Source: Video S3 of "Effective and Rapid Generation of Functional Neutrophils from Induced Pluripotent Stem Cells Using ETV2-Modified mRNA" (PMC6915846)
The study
The authors make neutrophils from human induced pluripotent stem cells (hiPSCs) by transfecting them with modified mRNA for the transcription factor ETV2, growing myeloid progenitors, then culturing these with G-CSF and the retinoic acid agonist Am580. They test how the resulting cells behave.

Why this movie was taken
It is one of three migration movies (vehicle control, fMLP, IL-8). Cells stained with calcein AM (live-cell dye) were seeded in a fibrinogen-coated microfluidic device, left to adhere for 30 min, then IL-8 was loaded. Left: transmitted light. Right: fluorescence of the same field, cells white, with yellow lines from automated tracking; the small orange-red marks on cells are not explained. 10x objective, one image every 30 s; printed clock (min:s) runs 01:00 to 44:30. Scale bar 100 µm. The side of the IL-8 source is not stated.

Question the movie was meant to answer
How do these cells move when exposed to IL-8, and does their movement have any preferred direction?

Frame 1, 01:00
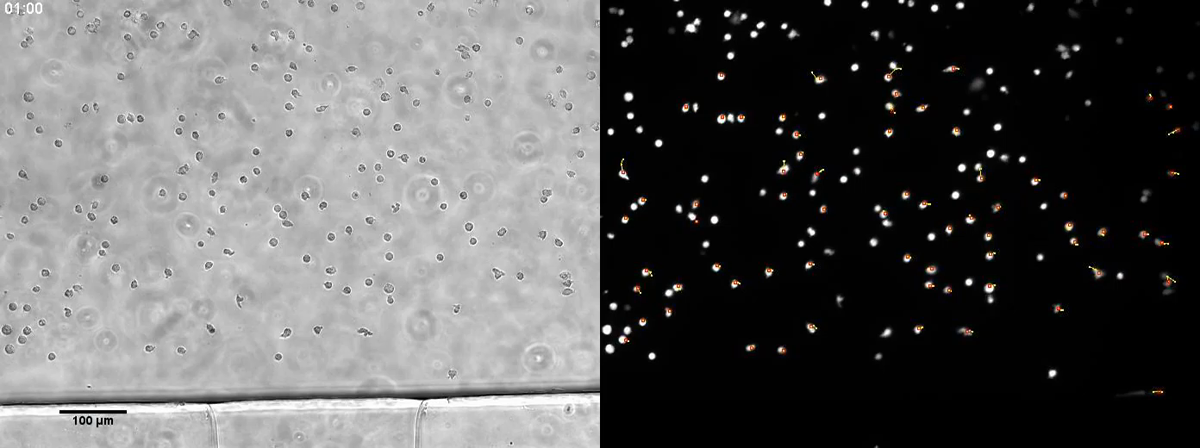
These are human neutrophils made from iPSCs, resting on fibrinogen, a ligand that neutrophils grip mainly through the β2 integrin Mac-1 (CD11b/CD18). In blood neutrophils, IL-8 binds the G-protein-coupled receptors CXCR1 and CXCR2. Signalling through Gi then drives Rac-dependent actin assembly into a leading lamellipod, while RhoA and myosin II contract the rear. A cell that senses more occupied receptors on one side can keep its front there and crawl up the gradient. A uniform dose can instead speed cells up without giving them a direction. The experiment asks whether these lab-made cells have that whole chain, from receptor to compass to motor, assuming IL-8 is indeed the stimulus here.

At one minute the population is mostly unpolarised. The majority of cells are compact and round, scattered singly or in small groups across the open chamber above the wall. Their calcein signal shows live cells with active esterases and intact membranes. A minority are already elongated or irregular, some of them dimmer, probably because they are flatter or carry less dye, so some are spreading or starting to polarise. The tracks, drawn on only some cells, are about a cell diameter or less, too short to establish any shared direction. The gradient may still be forming.

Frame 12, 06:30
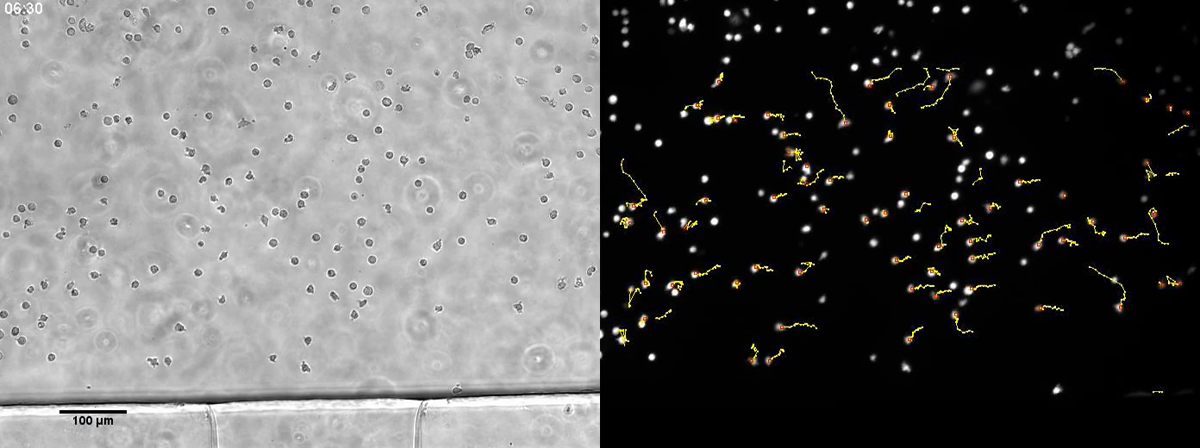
Many cells have switched from sitting still to crawling, and they already share a clear heading. Of about 145 cells that can be followed across these five and a half minutes, 64 moved more than 15 µm, and 51 of those went mainly leftward, parallel to the wall. Their net speed is typically 4 µm/min, with the quickest near 8 to 10 µm/min, slower than the 18 µm/min or so measured for blood neutrophils moving toward fMLP in narrow channels (PMC2912851). The bias is weakest in the fastest cells: several of the farthest travellers went diagonally toward the wall or to the right.

About a third of the cells moved less than 5 µm, which rules out a whole-field shift, though slow flow nudging loosely held cells could still contribute. Many of these still cells carry no track, and the strip farthest from the wall is not tracked at all, so the tracks overstate how motile the population is. Probably, receptor signalling is stabilising the actin-rich front on one side in responsive cells, while the others lack enough receptor, adhesion or maturity. So early and so consistent a heading suggests that an asymmetric cue is already in place, although the paths themselves wander.

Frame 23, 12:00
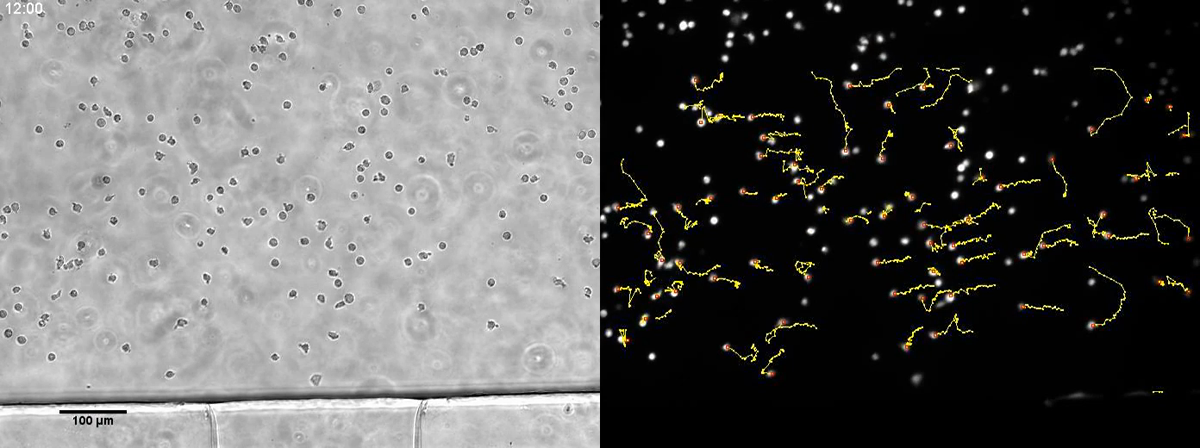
The responsive cells keep their leftward heading as strongly as before, and a few visibly steer into it. Of 71 cells that moved more than 15 µm, 57 went mainly left. Near the right edge, two cells that had set off rightward and toward the wall curve round in broad arcs and head left. In other neutrophils, a polarised cell often turns this way because its front is more sensitive than its contractile rear, so the Rac-driven lamellipod swings round instead of a new front forming at the back. The cell bodies fit that: in transmitted light one of the turning cells is elongated along its path and, once heading left, trails a small knob behind it, probably its contracting rear. Lamellipods themselves are not resolved.

In the central group, roughly parallel tracks lengthen leftward by about 15 to 30 µm, or 3 to 6 µm/min, slower than the earlier longest runs. At least one quiet cell has begun to creep left. A minority still loop, stall, go right or move along the axis perpendicular to the wall, while many round cells stay put. Still and opposing cells among the crawlers weaken the flow explanation, and the curving turns fit active, if noisy, chemotaxis, although the unknown source position leaves "up-gradient" unproven.

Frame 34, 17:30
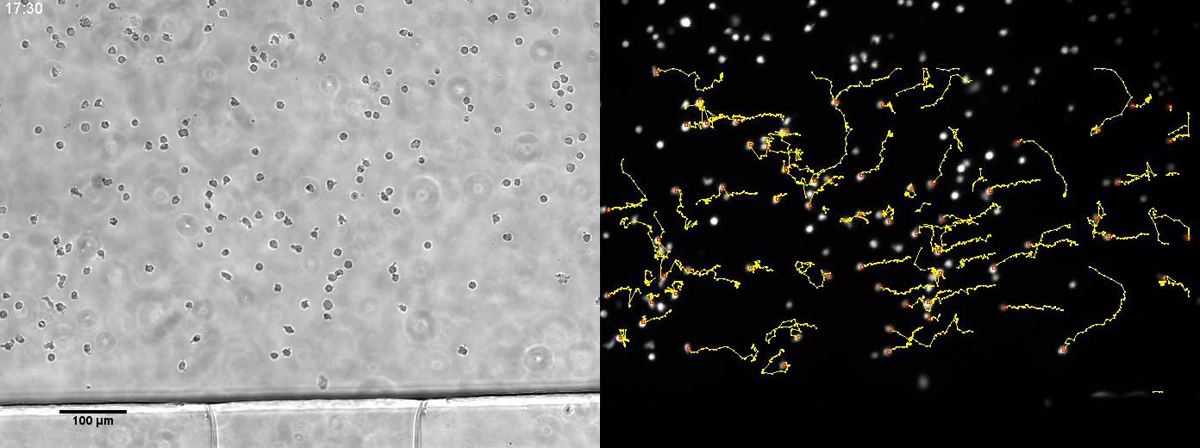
The responsive cells hold their polarity and most still go left, but a wallward component is starting to appear among those covering the most ground. Of 63 cells that moved more than 15 µm, 45 went mainly left and 13 mainly toward the wall; among those covering more than 30 µm the split is 12 to 9. Individual cells still steer into the common heading: one that had been travelling away from the wall bends left, while another that had been moving toward the wall turns left in the opposite rotational sense. These opposite turns argue against a simple turning habit and favour an external cue biasing where Rac-driven actin grows, although that signalling is not visible here.

Speed varies widely. Several central cells advance steadily but slowly, about 4 to 5 µm/min, while others cover roughly 60 µm, about 10 to 12 µm/min. Differences in Mac-1 grip or receptor number could explain this spread. Of the two cells that had arced leftward near the right edge, one has stalled and the other continues left and toward the wall. A few cells near the wall drift right, and many round cells stay fixed, again arguing against bulk flow.

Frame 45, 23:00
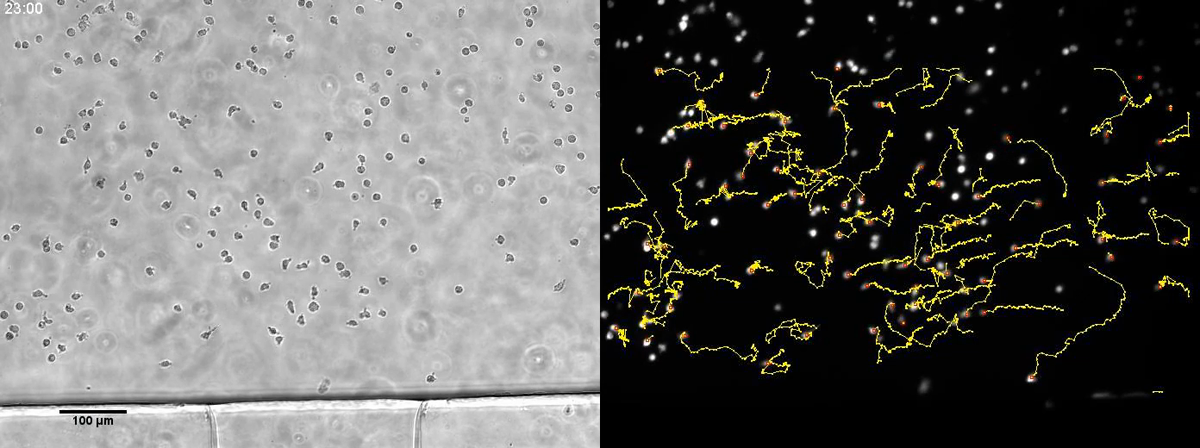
The shared leftward heading is weakening, and the cells covering the most ground now lean toward the wall. Of 68 cells that moved more than 15 µm, 40 still went mainly left, but of the 17 that covered more than 30 µm only 3 did, while 9 went mainly wallward. Central cells add about 20 to 30 µm to their parallel tracks, roughly 3 to 5 µm/min, so their polarity persists even though their speed is modest. Among the fastest is the cell that had arced leftward near the right edge. It covers about 65 µm, near 12 µm/min, and its path is now almost as much toward the wall as leftward.

Others ignore the bias: a central cell goes mainly toward the wall, one on the left crawls away from it, and the stalled partner near the right edge slips slightly back. Many round, bright cells stay put. Probably the cue only tilts the choice of front, while adhesion and contractility set each cell's speed. A flattening gradient or partial receptor desensitisation could explain the loosening of the heading, but neither is measured here. Straight jumps in crowded tracks may be identity swaps, so sharp turns there are unreliable.

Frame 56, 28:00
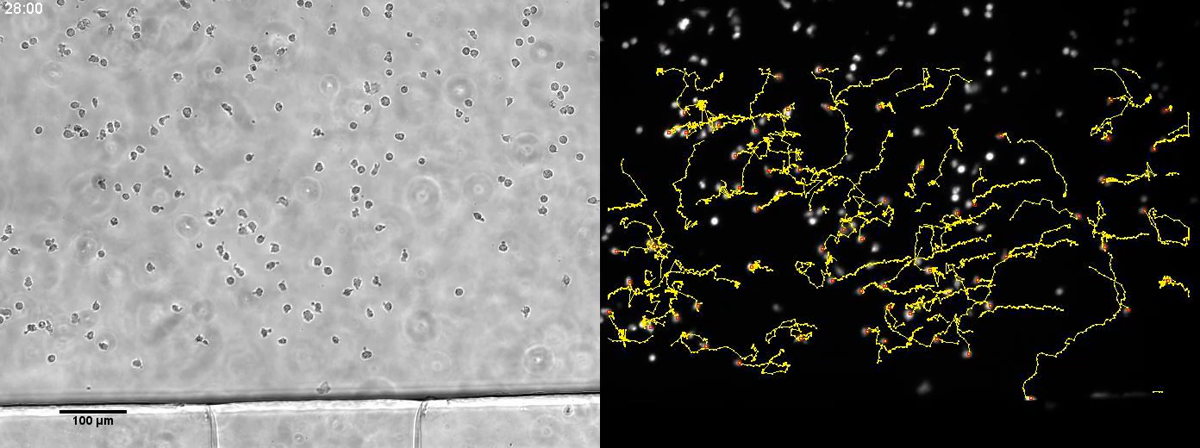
The motile cells remain polarised, but the leftward bias now holds mainly in the slower crawlers, and the fastest cells go elsewhere. Central cells add about 10 to 25 µm leftward, roughly 2 to 5 µm/min, and one nearer the wall makes about 40 µm. Near the right edge, a cell runs about 80 µm toward the wall, about 16 µm/min, while another heads right and slightly wallward for about 60 µm. Others at upper left crawl away from the wall.

The motor therefore works well in cells whose compass disagrees with their neighbours. Probably receptor input is strong enough to sustain Rac-driven fronts but too shallow or too saturated to orient them all. The earlier long-distance traveller reaches the wall by about 26:00 and then stalls, either physically blocked or held by adhesion there. Opposing runs beside fixed round cells make bulk flow still less likely.

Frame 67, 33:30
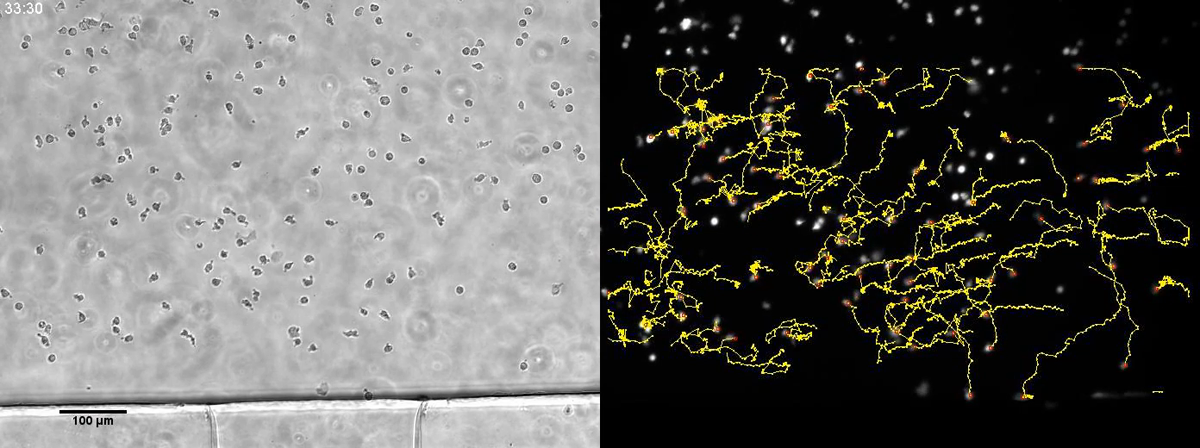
The population keeps a loose leftward heading while a few conspicuous runners go to the wall. Of 60 cells that moved more than 15 µm, 33 went mainly left and 11 mainly wallward. Among the 26 that covered more than 30 µm, 12 went left, 7 to the wall and 6 away from it. The cell that had been running wallward near the right edge keeps its front for another 80 µm or so, at about 15 µm/min. A lower-central cell covers about 65 µm to reach the wall, and a neighbour follows with about 60 µm, each at 11 to 12 µm/min. The earlier arrival has not left the wall.

Elsewhere one central cell adds about 20 µm left and slightly wallward, and one near the right edge about 30 µm. A left-hand cell still climbs away from the wall, while many bright round cells stay fixed, so bulk flow cannot account for this pattern.

Each runner probably sustains its polarity through Rac-driven actin at the front and myosin contraction behind. The cue may differ near the wall, but a handful of runners could equally reflect persistence after chance turns. The movie does not show the IL-8 distribution.

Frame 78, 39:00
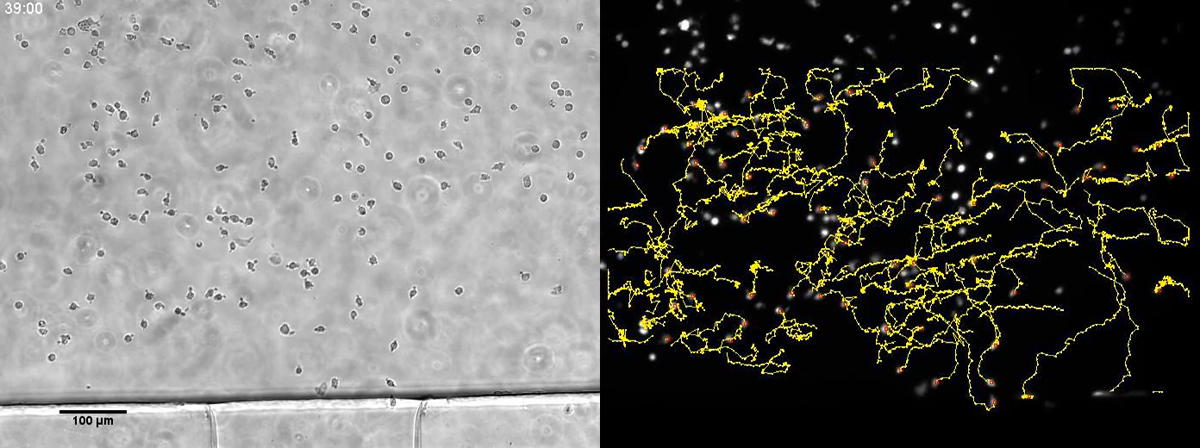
The cells are still crawling, but almost no common direction is left. Of 58 that moved more than 15 µm, 18 went mainly left, 13 right, 12 toward the wall and 15 away from it. The motor therefore outlasts the guidance: more of the cells now look elongated, often with a small knob trailing behind, so each keeps its own front and rear without agreeing with its neighbours.

The wall does not stop every cell. The runner near the right edge reaches it by about 36:30, after roughly 45 µm more, and flattens along it. In the lower centre, the first arrival passes across the wall line, shows beyond it from about 35:30, creeps some 35 µm rightward and by 39:00 is coming back, so there is probably a gap or a climbable face there. At least two others close in behind it.

Left of the central group, a few cells creep about 40 to 50 µm left, some also wallward, and draw near one another. Near the right edge, another still goes about 55 µm left, and a central cell climbs away from the wall. Many bright round cells remain fixed. The gradient may have flattened or the receptors adapted; neighbour-derived LTB4, which blood neutrophils release as a secondary attractant (PMC8262914), could add local headings. None of these is visible here.

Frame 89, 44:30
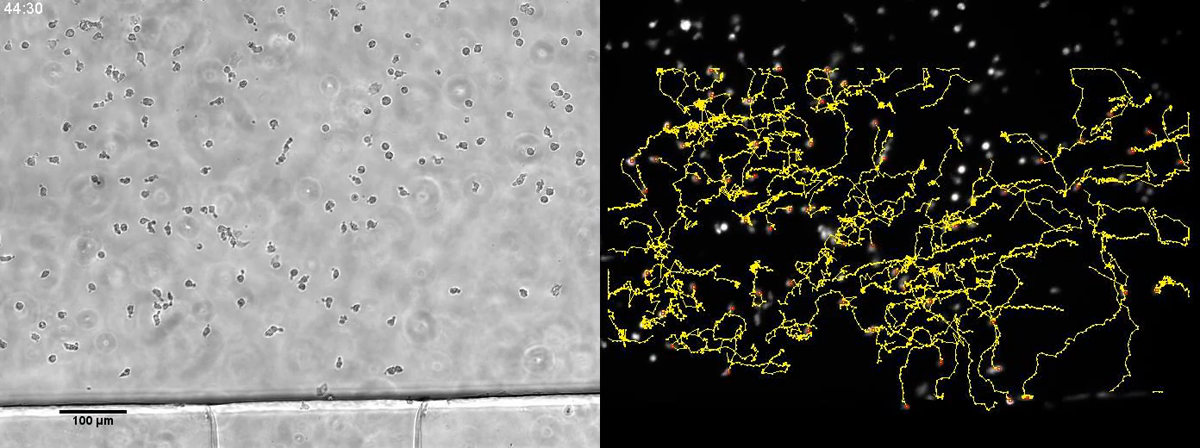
The population finishes the recording still motile but with little common direction. Of 59 cells that moved more than 15 µm, 22 went mainly toward the wall, 17 left, 12 away and 8 right. In the lower centre arrivals continue: one cell covers about 55 µm to reach the wall by roughly 43:30 and then shows beyond the wall line. Traffic there runs both ways, because the cell that had crossed earlier comes back over the line and one cell turns from the wall and meets an oncoming neighbour, so the wall is not a trap. Elsewhere, a left-hand cell runs wallward, a central cell climbs some 50 to 60 µm away from the wall, and another, at upper left, goes right. Many bright round cells remain fixed.

Left of centre, about five polarised cells close in from both sides and by about 42:00 touch in one clump, which keeps changing shape but holds until the end. Neighbour-derived LTB4, which drives neutrophil swarming in damaged tissue (PMC7372224), could draw them together, but sticky chance encounters would look the same.

Over the whole movie, a responsive subset shows a working motor and durable polarity, with a strong early leftward heading that fades step by step into mixed headings. A directional cue that flattens, or cells that stop reading it, fits best; proving chemotaxis requires the source position and the vehicle control.

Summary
These iPSC-derived neutrophils crawl on fibrinogen, which blood neutrophils grip mainly through Mac-1. In those cells, IL-8 acts through CXCR1/2 and Gi to build a Rac-driven actin front, while RhoA and myosin II contract the rear. The same circuit probably runs here, but the movie shows only its output.

At 01:00 most cells are round with very short tracks. By 06:30 somewhat under half are clearly crawling, and four in five of these go left, parallel to the wall, typically at 4 to 5 µm/min. The heading stays this strong to 12:00, when two cells curve round in broad arcs to join it. By 17:30 a wallward component appears among the cells covering most ground, and by 23:00 the shared heading is weakening.

From 28:00 the fastest cells take several headings, with some runs to the wall at 10 to 16 µm/min. By 39:00 left, right, wallward and away are nearly balanced. About a third of the cells barely move in any interval. The motor therefore lasts, with more elongated, tail-bearing cells late on, while shared guidance fades.

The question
The cells crawl, and early on they do have a preferred direction. Among cells moving more than 15 µm, 51 of 64 go mainly left up to 06:30 and 57 of 71 up to 12:00. This falls to 26 of 58 by 28:00, partly recovers to 33 of 60 at 33:30, then drops to 18 of 58 at 39:00, when the headings are close to random.

The companion movies sharpen this. In the first, probably the vehicle control, 16 of 56 cells move as far in the first interval and show no significant shared heading, so some crawling needs no attractant. In the second, probably fMLP, 49 of 76 early movers go right, and that bias is gone by 17:30. A directional cue that acts early and then fades therefore fits better than chemokinesis alone. Stationary neighbours and curving turns argue against bulk flow. Chemotaxis toward IL-8 remains unproven because the source side, gradient and treatment labels are unconfirmed. Dense tracks also hide identity swaps and omit many cells.

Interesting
1. Mobile and immobile cells coexist side by side. This could reflect uneven maturation, CXCR1/2 levels or Mac-1 activity. I am confident of the difference, not its cause. Staining for CXCR2, CD11b and CD16 after tracking would test this.

2. Guidance fades before motility does. The gradient may flatten, or receptors may desensitise. My confidence is high for the fading, low for the cause. Imaging a fluorescent tracer of similar size to IL-8, and renewing the gradient at 30 min, would separate these.

3. Late on, some cells pass across the wall line and at least one returns (35:30 to 40:00), while about five cells gather left of centre (40:30 to 44:30). Attraction by LTB4 is possible, chance contact too. My confidence is high for the events, low for mechanism. Blocking the LTB4 receptor BLT1 would test the gathering.

4. Calcein in cells that keep moving falls to about half, probably through bleaching, while some round, still cells stay bright. One non-moving cell instead loses most of its dye between about 13:30 and 23:00, beside neighbours that keep theirs, which suggests a leaking membrane or dye export. My confidence is moderate. A death marker and an unilluminated control would test it.

